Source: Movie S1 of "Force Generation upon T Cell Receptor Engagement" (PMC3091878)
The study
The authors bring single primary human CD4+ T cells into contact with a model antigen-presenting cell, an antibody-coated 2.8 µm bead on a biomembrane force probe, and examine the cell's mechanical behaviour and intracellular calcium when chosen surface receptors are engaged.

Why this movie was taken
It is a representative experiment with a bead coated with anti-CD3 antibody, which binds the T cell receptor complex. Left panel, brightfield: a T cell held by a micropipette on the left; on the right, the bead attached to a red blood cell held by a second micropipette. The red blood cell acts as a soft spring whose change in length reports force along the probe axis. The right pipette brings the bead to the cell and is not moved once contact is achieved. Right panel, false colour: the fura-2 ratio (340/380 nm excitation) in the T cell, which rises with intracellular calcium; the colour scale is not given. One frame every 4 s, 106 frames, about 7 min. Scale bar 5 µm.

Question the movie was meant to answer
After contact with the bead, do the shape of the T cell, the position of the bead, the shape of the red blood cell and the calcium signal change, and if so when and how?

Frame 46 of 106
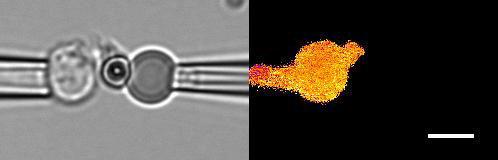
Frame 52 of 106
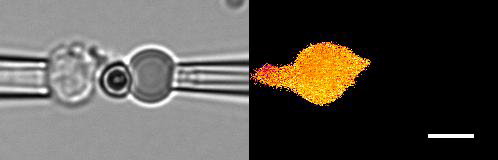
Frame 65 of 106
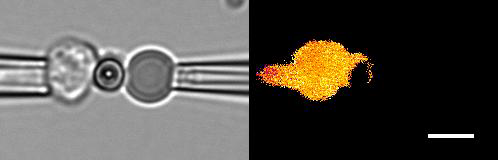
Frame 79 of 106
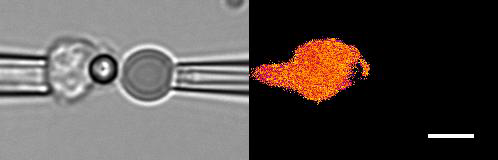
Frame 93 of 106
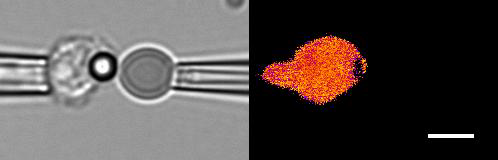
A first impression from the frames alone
The T cell's dye arc lies in the bead-red blood cell junction as bead and spring draw apart. Seen: around frames 49-58 the bead overlaps or abuts the red blood cell in projection. By frames 70-79 their centres are roughly 0.8 µm farther apart along the axis, and the bead has moved farther than the red blood cell's near face. The fura-2 arc appears on the bead's far rim and, by eye, coincides with this junction in frames 64-85. Inference: the T cell may be wedging a thin sheet into the junction and partly peeling the bead's artificial attachment, or the red blood cell may be drawing out a short neck. Force would then be partly hidden in the attachment, and red blood cell length would not fully track bead travel. Simpler alternative: the bead rolled from above or below the red blood cell into line with it, and the arc is scattered dye light.

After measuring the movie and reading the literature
T cell caps bead as bead-spring joint loosens
In one filmed cell, while a T cell wraps round a bead glued to a red blood cell, the bead moves about 0.75 µm away from the red cell's fitted near pole with little stretch of the red cell, just as dye-filled T cell material appears at that joint; whether that material pries the joint loose is untested.

This T cell ends by capping its bead. The question is what happens at the far side, where the bead is glued to the red blood cell (RBC) that acts as the spring.

Cause cannot be settled here: there is no RBC membrane label and no depth information, and a direct measure of the RBC rim moves only 0.1-0.2 µm. What follows concerns distances in projection, in one cell with one partial repeat.

Unloaded, bead and RBC centres lie 4.07-4.16 µm apart. In pushing, the bead rolls out of plane and the projection falls to about 3.7 µm. It then rises to 4.9-5.0 µm by frames 79-83. About 0.4 µm is roll. About 0.85 µm is not: in frames 76-82 the bead's focus nearly matches the unloaded frames.

RBC stretch does not supply it either. Distance from bead centre to the fitted RBC pole grows from 1.13 to about 1.9 µm at axis ratio 1.05. Some 0.27 µm of this is loss of an initial overlap, so clear separation is at most about 0.5 µm. In S5, where the cell pulls without a cup, the same measure rises only 0.05-0.16 µm at axis ratio 1.06-1.12. In S2, where the cell embraces the bead, it rises about 0.35 µm with an unstretched RBC. So 2 of 2 measured embracing cells show excess and 1 of 1 pulling cell without a cup shows little.

Far-side dye is absent in frames 53-59, then 2, 12 and 44 pixels in frames 60-62, at the bead rim. The first pixels are scattered; they join the upper arm by about frame 63 and thicken. Scattered light is unlikely but not excluded.

Order is not decisive. The bead starts back at frames 56-58, before the dye, which favours pulling first. Yet in frames 61-65, as the pole distance goes from 1.33 to 1.58 µm, the RBC is not elongated, which suits low axial tension or a wedge. The bead is out of plane then, so neither point is firm. After frame 82 the RBC stretches while the bead hardly moves, so bead position and RBC stretch are uncoupled.

The paper shows the arc in Fig. 1B and reports engulfment, but tracks only bead and pipette, so loosening would be counted as elongation. Its loading rates come from early pulling under another protocol. The nearest opened precedent is the macrophage shovel under bacteria. A T cell doing this on a soft spring is possible, at about three in ten.

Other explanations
1. Bead merely rolls into line. For: the bead is off-plane in frames 46-66, explaining about 0.4 of 1.2 µm. Against: +0.85 µm at near-matched focus; hiding it needs about 2.7 µm of unloaded z offset (calculated). As full account 0.12.
2. Ordinary elastic RBC pole. For: in S5 the same metric reaches 2.13 at axis ratio 1.24 as the RBC turns lemon-shaped, and S1 does so somewhat after frame 100. Against: S1 axis ratio is 0.95-1.05 in frames 61-82. As full account 0.1.
3. Peeling or patch shrinkage by oblique pulling, with the T cell filling the space afterwards. For: retreat precedes the arc by a few frames, and the paper places the start of pulling here. Against: the RBC is not elongated during frames 61-65, so axial pull was small then. Not excluded; 0.5.
4. Scattered or refracted dye light. For: the first far pixels in frames 61-62 are scattered spots only weakly linked to the upper arm; the ratio colour cannot discriminate. Against: absent in frames 53-59, linked to the arm by frames 63-66, then thickening. 0.15.
5. Late T cell grip on the RBC, or re-zippering; a bead z shift after frame 84 competes. Untested.

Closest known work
Nearest opened: PMC3791455 (passages). Macrophages push a lamellipodium under surface-bound E. coli and break its attachments before engulfment, with interference and confocal proof and 15 time-lapse experiments. Same: a cell sheet entering the joint between target and support. Different: cell, receptor, rigid support. Left as new: a CD3-bead joint on a soft RBC spring loosening during T cell capping, in 1 cell plus 1 partial repeat, without proof of wedging.
PMC3091878 (opened): same movie; engulfment and probe elongation, no joint.
PMC10744658 (passages): force probe pulling tubes from vesicles; no joint failure in passages read.
PMC11596049 (abstract opening only): macrophages engulf coupled IgG-coated and uncoated beads.
Seven keyword searches of titles and abstracts, so absence is weak evidence.

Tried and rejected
Pure roll-in: rejected as full account by focus matching. Pure elastic stretch: rejected as full account by S5 and by axis ratios in frames 61-82. Ellipse pole distance as gap width: rejected, since S5 shows it includes the lemon tip and the unloaded value includes an overlap. Direct rim detection: small shift, +0.1-0.2 µm in S1 and about +0.25 in S2, none in S5; fringe-limited. Order of arc and opening: retreat first by a few frames, crossing of the unloaded distance and first pixels together at frame 60; not decisive at 4 s. S5 from frame 130: fit failed, discarded. S8: actin round the bead, no obvious opening by eye, not measured.

